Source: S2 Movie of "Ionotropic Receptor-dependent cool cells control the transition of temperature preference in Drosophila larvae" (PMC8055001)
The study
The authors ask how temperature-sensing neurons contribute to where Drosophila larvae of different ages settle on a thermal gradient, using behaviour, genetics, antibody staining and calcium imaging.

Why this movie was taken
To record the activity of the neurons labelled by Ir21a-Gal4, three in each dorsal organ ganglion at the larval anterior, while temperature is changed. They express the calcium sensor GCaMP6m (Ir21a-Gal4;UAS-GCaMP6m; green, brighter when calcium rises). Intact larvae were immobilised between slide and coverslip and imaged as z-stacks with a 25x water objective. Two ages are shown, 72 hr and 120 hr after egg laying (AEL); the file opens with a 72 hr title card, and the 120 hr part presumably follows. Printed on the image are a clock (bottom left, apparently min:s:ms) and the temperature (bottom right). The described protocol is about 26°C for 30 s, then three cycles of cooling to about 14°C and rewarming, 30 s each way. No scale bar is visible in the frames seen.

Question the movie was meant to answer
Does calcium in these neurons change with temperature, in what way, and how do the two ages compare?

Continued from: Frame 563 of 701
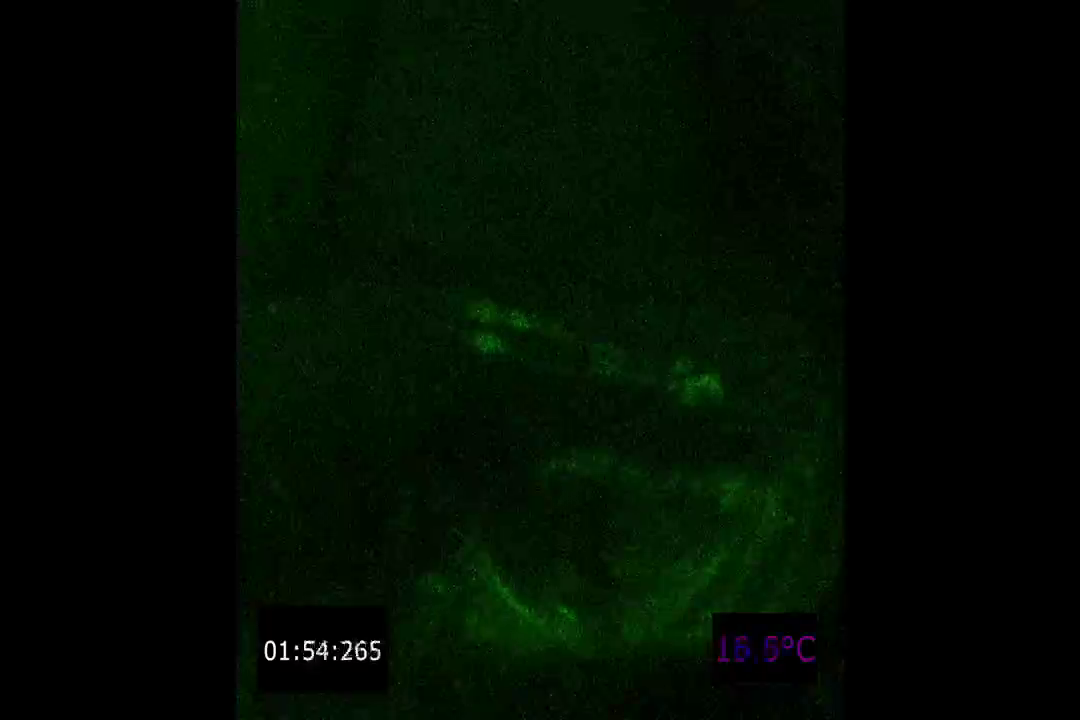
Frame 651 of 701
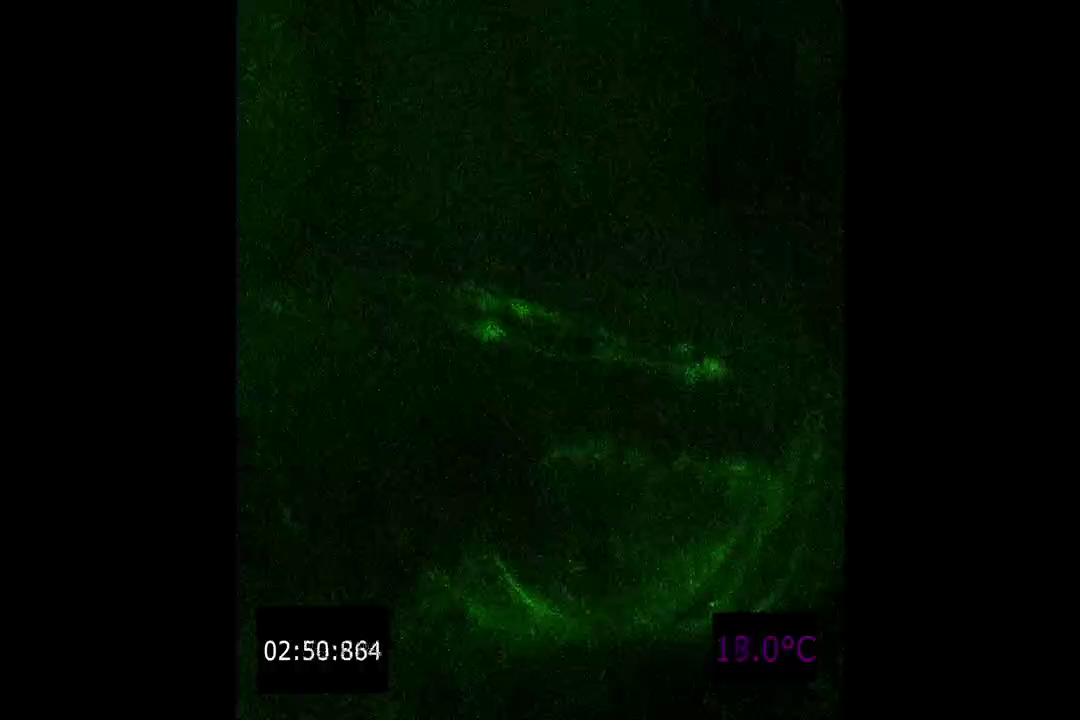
Warming shuts down the 120 hr larva's Ir21a-Gal4 neurons again, and a third cooling re-excites them, so three exposures do not exhaust the response. GCaMP6m is still strong at 15.0°C (2:03), has fallen sharply by 18.5°C on rewarming, is almost gone by about 22.5°C and is dark at 26.0°C, while the autofluorescent curve in the head stays nearly constant. The cold-evoked current has therefore probably closed, letting calcium be cleared. This loss while still cold resembles 72 hr and weakens my claim that older cells switch off more slowly. The most anterior cell body, probably the B-type cell, and its ending again outlast one neighbour, remaining faintly visible at 20 to 20.5°C.

On the third cooling, one cell body at most glows faintly at 22.0 to 21.0°C; the cell bodies and one forward ending are rising together at 20.5°C (2:44.5) and are clear by 20.0°C. Onset has thus moved from about 25.5 to 23.5 to 20.5°C, the same colder drift as at 72 hr, in a second animal. Accumulating adaptation is a likely cause, though a drifting offset between thermometer and tissue could mimic it.

After the first cycle the anterior cell body no longer starts clearly later than the others. Its ending still brightens last and is only faint at 18.0°C, where focus may matter.

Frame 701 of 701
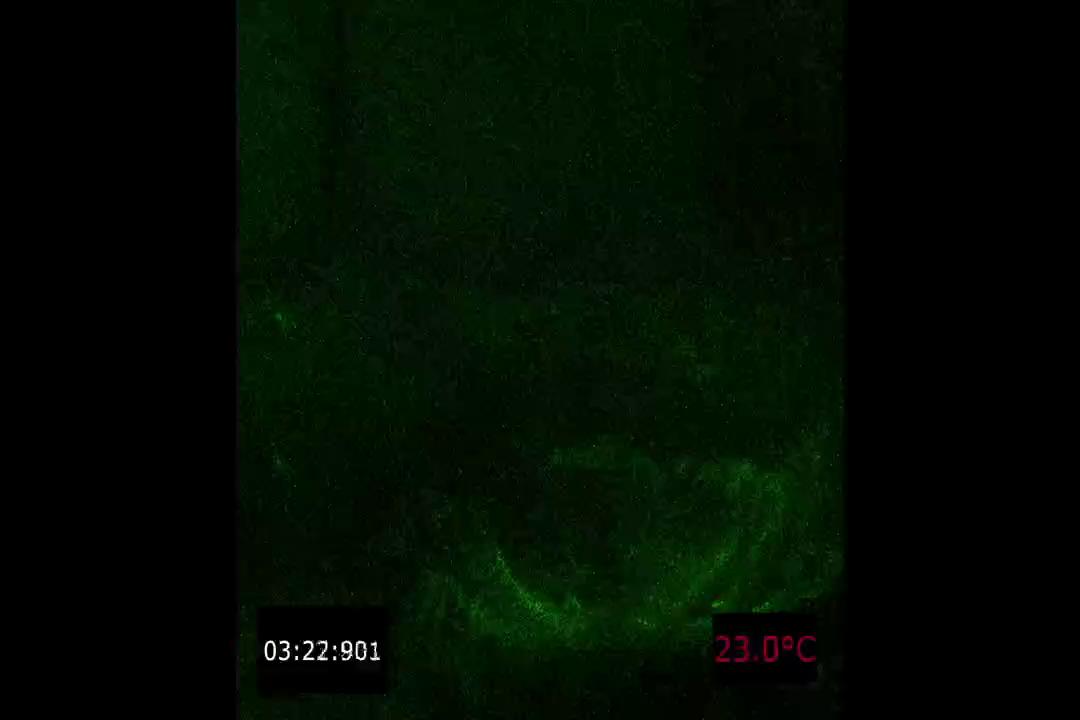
The 120 hr larva's Ir21a-Gal4 neurons stay excited to about 14°C, then switch off a third time on rewarming, but not evenly. GCaMP6m in the two rear cell bodies and the paired dendritic endings has already dimmed at 15.5°C, while the most anterior cell body, the third ending and a thin process between them persist at 18.5°C. All are faint at 21.5°C and almost gone at 23.0°C, as pumps and exchangers probably clear calcium.

The structures that persist form one continuous neuron, from cell body through dendrite to ending, and the same cell outlasted its neighbours in the two earlier rewarmings. Its position fits the slower B-type cool cell [PMC11459462], so slower shutdown is a better explanation than focus alone, although a tilt in the focal plane along this cell cannot be excluded. One neighbouring cell body had also begun to fade during the last of the cooling, while this one held steady, which suggests more adaptation in the first pair.

Both ages show reversible cooling activation over three cycles, the same first onset near 25°C and the same drift to colder onsets. The sensory response is therefore broadly retained, leaving downstream change plausible, but one larva per age and unmatched brightness cannot exclude a sensory difference.

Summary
The Ir21a-Gal4 neurons of the larval dorsal organ act as reversible cooling detectors. In earlier work their cool response required Ir21a, Ir25a and Ir93a, which support a cool-evoked voltage change in the dendritic bulbs [PMC5052030]; here voltage-gated channels probably add calcium, and pumps and exchangers clear it on warming.

In the 72 hr larva, GCaMP6m was dim at 26°C. It began to rise about a second after cooling started (32.0 s, 25.5°C); two neurons were bright by 34.2 s (24.5°C) and a third at 45.9 s (20.0°C). All three stayed near display saturation into the cold, lost most of their signal by 75 s (19.5°C) on rewarming, and then sank below their starting level. The second and third responses began later and colder, at about 22.5 and 21.5°C.

In the 120 hr larva, a weak initial signal faded within 10 s at constant 26°C. Cooling lit two cells faintly by 31.0 s and strongly by 33.6 s (25.0°C), and a third at 41.6 s (21.5°C); probable dendritic endings also responded. Later responses began at about 23.5 and 20.5°C, and the last was almost gone at 3:22.9 (23°C).

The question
Yes: calcium rises on cooling and falls on warming, in three of three cycles at both ages. The movie answers this clearly (72 hr: frames 81, 99, 149, 183, 239, 283, 325; 120 hr: frames 437, 449, 527, 539, 605, 643, 701).

It answers the age comparison only partly. Cycle by cycle, onset agrees to within about 1°C, and both larvae show the same colder drift. The first shutdown was slower at 120 hr, but the later ones were not. The 120 hr signal is dimmer, but depth, focus and sensor expression could explain that, and saturation at 72 hr hides peak size. With apparently one larva per age, the cooling response is retained, but equal sensitivity is not shown. The movie does not test behaviour or receptor dependence.

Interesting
1. Onset depends on history and direction. The first two cells responded within 1 to 3 s after a steady warm hold, but only after 7 to 13 s when cooling followed rewarming, at both ages; and they fell dark on warming at temperatures where they had been bright on cooling. Adaptation, or suppression by warming, would explain both. I am confident of the effect, less of the cause, because a thermometer lagging the tissue or a drifting offset could mimic parts of it. Varying the length of the warm hold, slow ramps and a temperature probe beside the ganglion would separate these.

2. A distinct third neuron. One cell, the most anterior, lit up later than its neighbours in all three 72 hr cycles, at a steady 19 to 20°C while their onset drifted, and in the first cycle at 120 hr; at 120 hr it also tended to fade last. It is probably the B-type cool cell, which in earlier work is most anterior, has a shorter dendrite and activates at colder temperatures and more slowly than the two A-type cells [PMC11459462]. I am fairly sure of the lag at 72 hr, less of the identity. Ratiometric volume imaging and drivers that separate A-type from B-type cells would test it.

3. An early signal at 120 hr. Weak GCaMP6m faded at constant 26°C, with a smaller fall at 72 hr, perhaps calcium left from handling at a cooler temperature. I have low confidence, since movement or bleaching could contribute. Varying temperature before recording, with a reference marker, would test it.

